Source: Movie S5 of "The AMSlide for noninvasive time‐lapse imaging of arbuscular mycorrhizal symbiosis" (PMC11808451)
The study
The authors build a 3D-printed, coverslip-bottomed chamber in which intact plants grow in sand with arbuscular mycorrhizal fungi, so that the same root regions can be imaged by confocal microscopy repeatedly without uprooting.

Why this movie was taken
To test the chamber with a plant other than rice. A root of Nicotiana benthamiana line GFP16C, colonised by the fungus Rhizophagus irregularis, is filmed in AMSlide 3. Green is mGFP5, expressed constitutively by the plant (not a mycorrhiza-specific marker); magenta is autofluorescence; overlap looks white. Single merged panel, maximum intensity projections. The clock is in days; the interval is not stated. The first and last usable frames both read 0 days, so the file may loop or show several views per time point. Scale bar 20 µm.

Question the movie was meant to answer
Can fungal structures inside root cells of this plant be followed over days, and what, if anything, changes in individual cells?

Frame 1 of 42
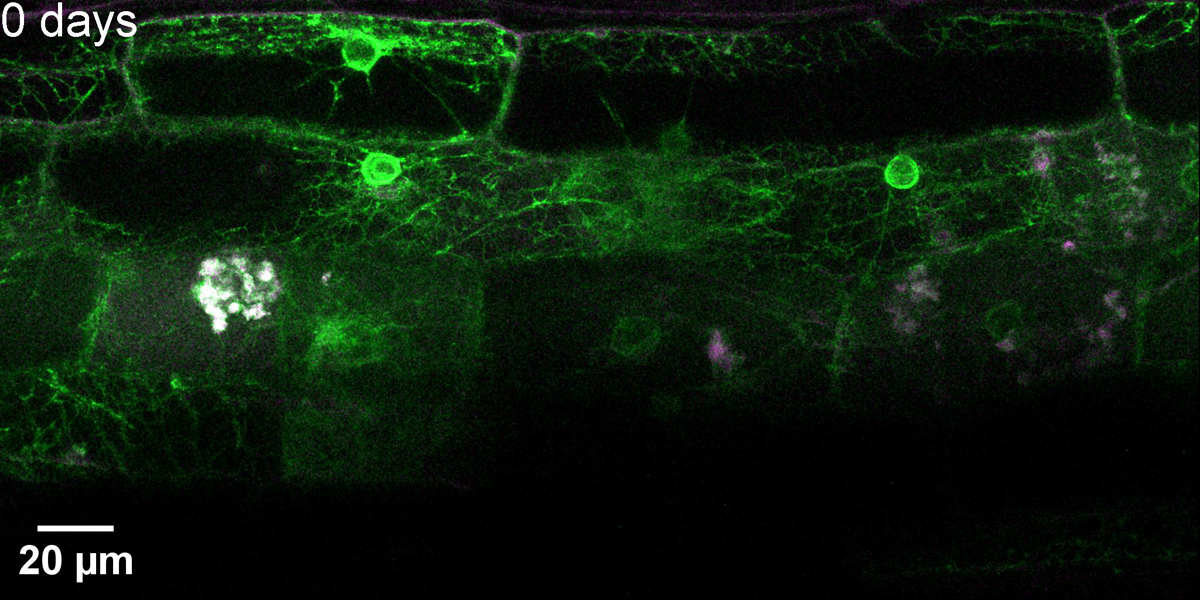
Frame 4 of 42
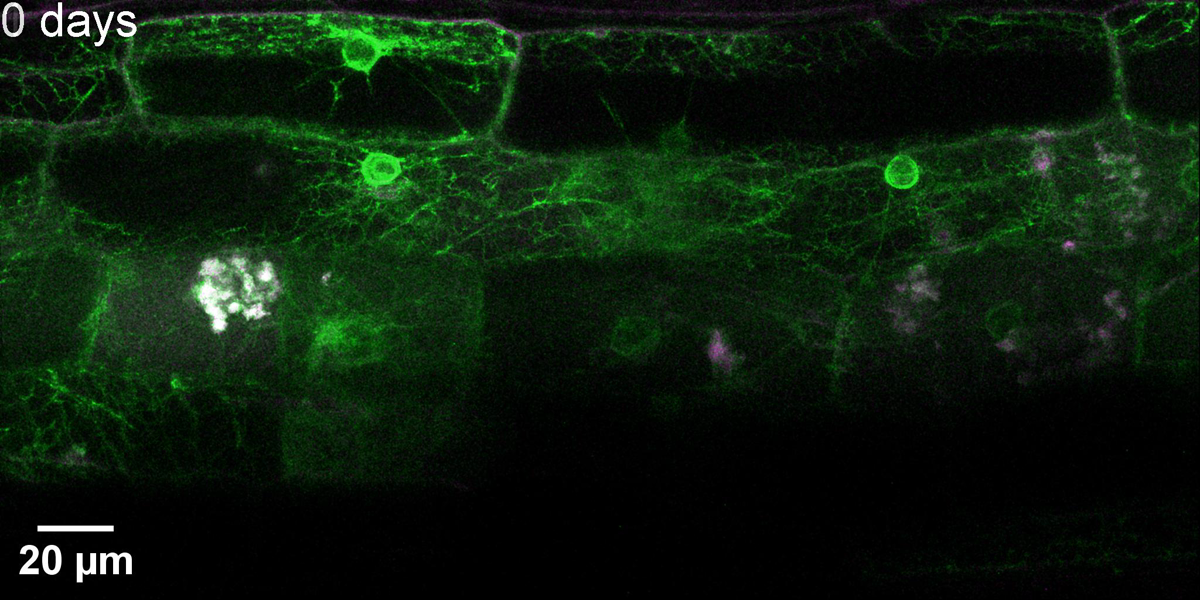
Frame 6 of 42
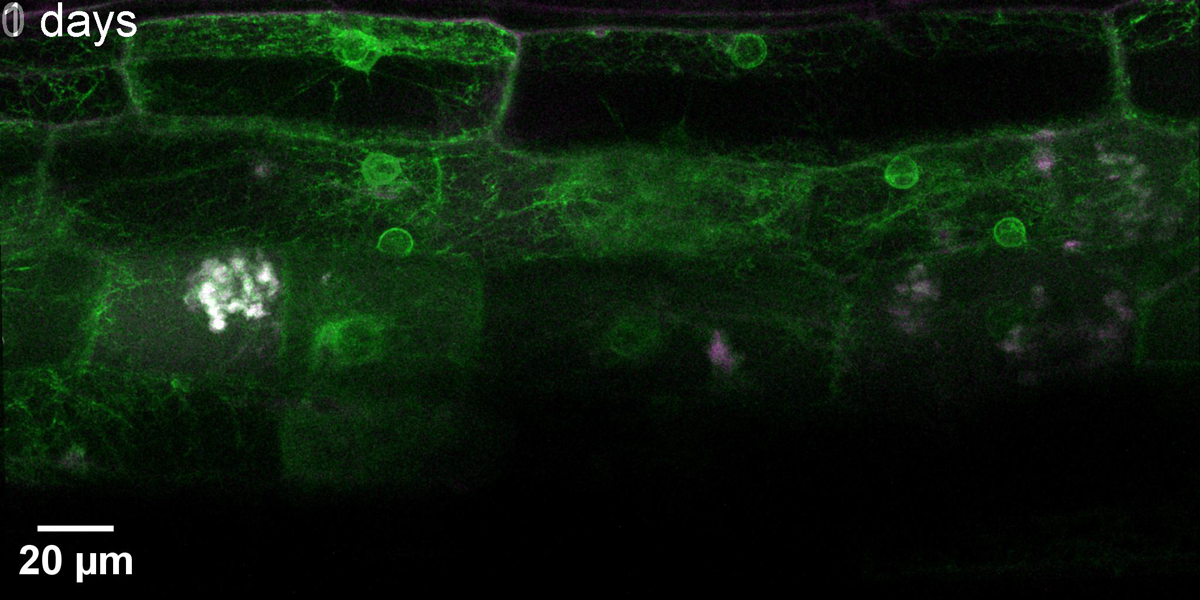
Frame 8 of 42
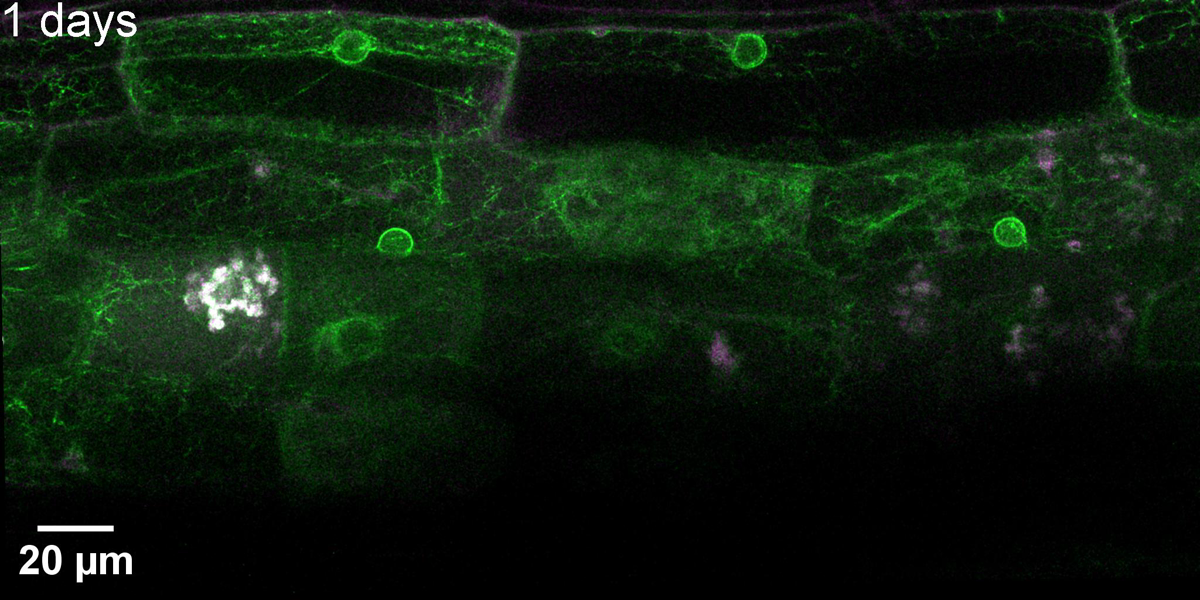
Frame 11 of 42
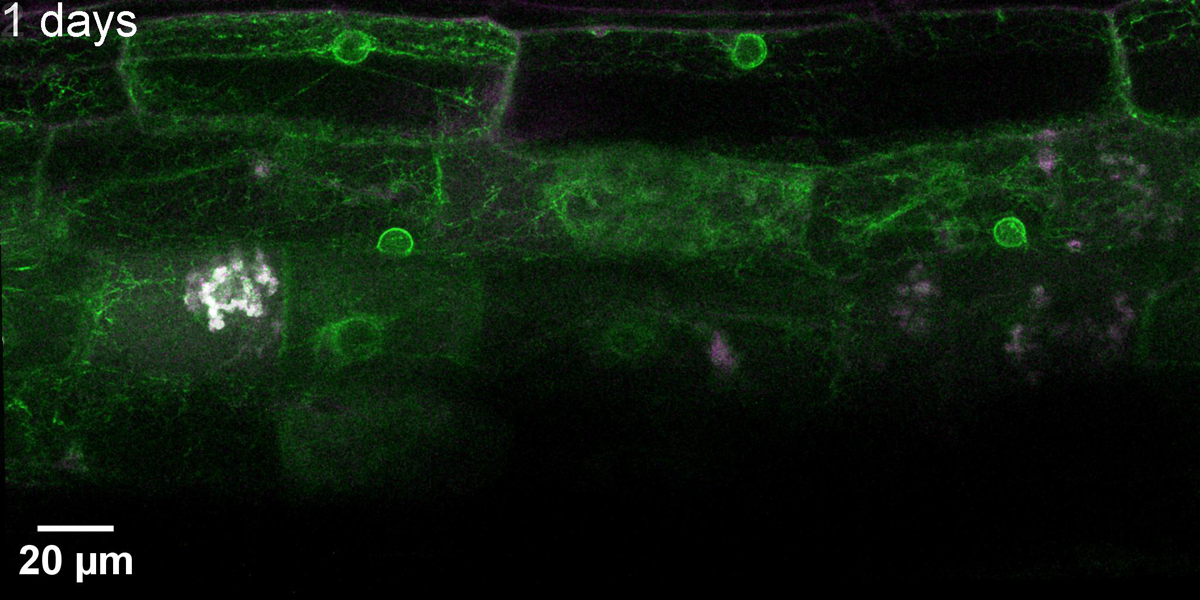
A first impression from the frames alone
A deep cell goes from smooth GFP haze to a mottled body in both channels, the best candidate for a new or newly collapsing fungal structure. Seen: the cell has flat GFP haze on day 0, a greyer fill on day 1, and by day 2 a clumpy body with the same pattern in both channels that stops short of one end wall. Notes put its autofluorescence at about three times the day 0 value. The adjoining neighbour, with the blurred perinuclear ring, changes little. Inference: signal shared by both channels suggests broad autofluorescence rather than ER alone, so a branched fungal structure may be filling or degrading here. Sampling may have shifted in depth, since the ER network of the lower cell beneath the cluster fades over the same days.

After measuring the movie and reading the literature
Deep root cell's haze becomes autofluorescent clumps
In one deep root cell, between the second and third daily images, an even green haze gives way to clumps that glow in both colour channels; a collapsing arbuscule (the branched fungal structure inside the cell) is the likeliest reading, but a shift in imaging depth cannot be ruled out.

The tests that would settle this cannot be run here: there are no z-stacks, no fungal marker and no later days, and the figure showing the experiment (Fig. S5c) could not be displayed. What follows concerns one cell in one root at three times.

Arbuscules are short-lived branched fungal structures that fill a root cell and then collapse. The first reader flagted no artefact of playback: although the movie is only three daily images, crossfaded and looped, the deep cell really does differ between the unblended frames. Its even haze on days 0 and 1 is replaced on day 2 by clumps. Clump-scale autofluorescence contrast goes 1.4, 1.5, 5.1; of 154 overlapping tiles over the root, the four largest gains all lie on this cell. The two channels become almost one picture (correlation 0.71 to 0.95).

Other features are less special. Autofluorescence rises 2.5-fold here, but it also rises in upper cells. The red/green ratio doubles, yet 49 of 652 tiles away from the cell do as well or better, and the one-third loss of GFP excess is matched by 21% of tiles and by both measured neighbours. The reported gap at one end wall is not a reliable change.

Was a fungus filling the cell or breaking down? Haze preceding clumps, falling GFP excess and green coming to track autofluorescence fit breakdown better. In the rice movie, three of four arbuscules end as clumps with a raised red/green ratio, and the fourth disappears. That comparison uses a membrane reporter, so it is an analogy. I put collapse of an existing arbuscule at about 50%.

The chief rival, about 30%, is that day 2 sampled another depth. ER texture in the adjoining lower-left cell halves, and registration of this region is inconsistent. Against it, three older autofluorescent patches hold steady and the clumped pattern has no good match on earlier days, though a body outside the earlier stacks would not be found.

Neither reading is a discovery. The source titles this movie arbuscule growth and collapse and says rice collapse mostly takes less than a day. The same chamber was used in a later rice study that describes clumped, retracted branches and then an autofluorescent mass. What remains is one unmarked candidate in a second host.

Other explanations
1. Change in sampled depth or stack tilt, about 30%. For: ER fine texture in the lower-left cell fell 7.9 to 3.5, and in the epidermal cell 14.4 to 9.6; GFP excess fell in neighbours too. Against: three older autofluorescent patches changed little (16.7 to 18.9; 12.2 to 11.8; 10.3 to 10.0); the day 2 pattern has no good match on day 0 or 1 (best r 0.24, 0.31), though this cannot find a body lying outside the earlier stacks. A merely deeper-reaching stack could not remove ER from a maximum projection, but a shift or tilt could. Registration of the lower region gave inconsistent values (0 to 6 px; 0.2 px to over 9 px by window), so it neither supports nor excludes this.
2. New or maturing arbuscule, about 10%. Against: haze came first, and GFP excess falls.
3. Plant-side autofluorescence (phenolics, stress, dying cell), about 8%. For: red rises strongly in upper cells (epidermal 9.7 to 23.2). Against: those cells show little comparable clumping.
4. Display, gain or crossfade artefact, about 2%: real frames, no saturation, near-flat immediate neighbours.

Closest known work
Nearest: PMC13282384 (opened, passages): same chamber, rice. Early collapse = clumped branches retracted from the cell boundary; late collapse = a single mass of autofluorescent material; on average 75% of arbuscules develop and collapse in 1-2 days (n = 56, 5 plants). Same: clumping plus autofluorescence on a daily scale. Differs: rice, membrane marker, branches resolved. Left as new: at most one unmarked candidate in a second host.
PMC11808451 (source, opened, passages): claims growth and collapse for this movie, without per-cell numbers.
PMC5784984 (not opened, abstract only): Medicago defensin in late restructuring of arbuscule cells; related stage only.

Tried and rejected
Withdrawn after checking: (a) retraction from end wall and lower margin as evidence - edges move little and depend on channel and registration; (b) red/green ratio and GFP loss as specific to this cell - 49 of 652 off-target tiles match the ratio rise and 21% of tiles match the GFP loss. Rejected: crossfade as cause; global gain or bleaching as sole cause; steady three-day progression. Failed: body area by threshold, because the region merged with the rest of the root; no area is claimed. Not possible: depth matching from projections.

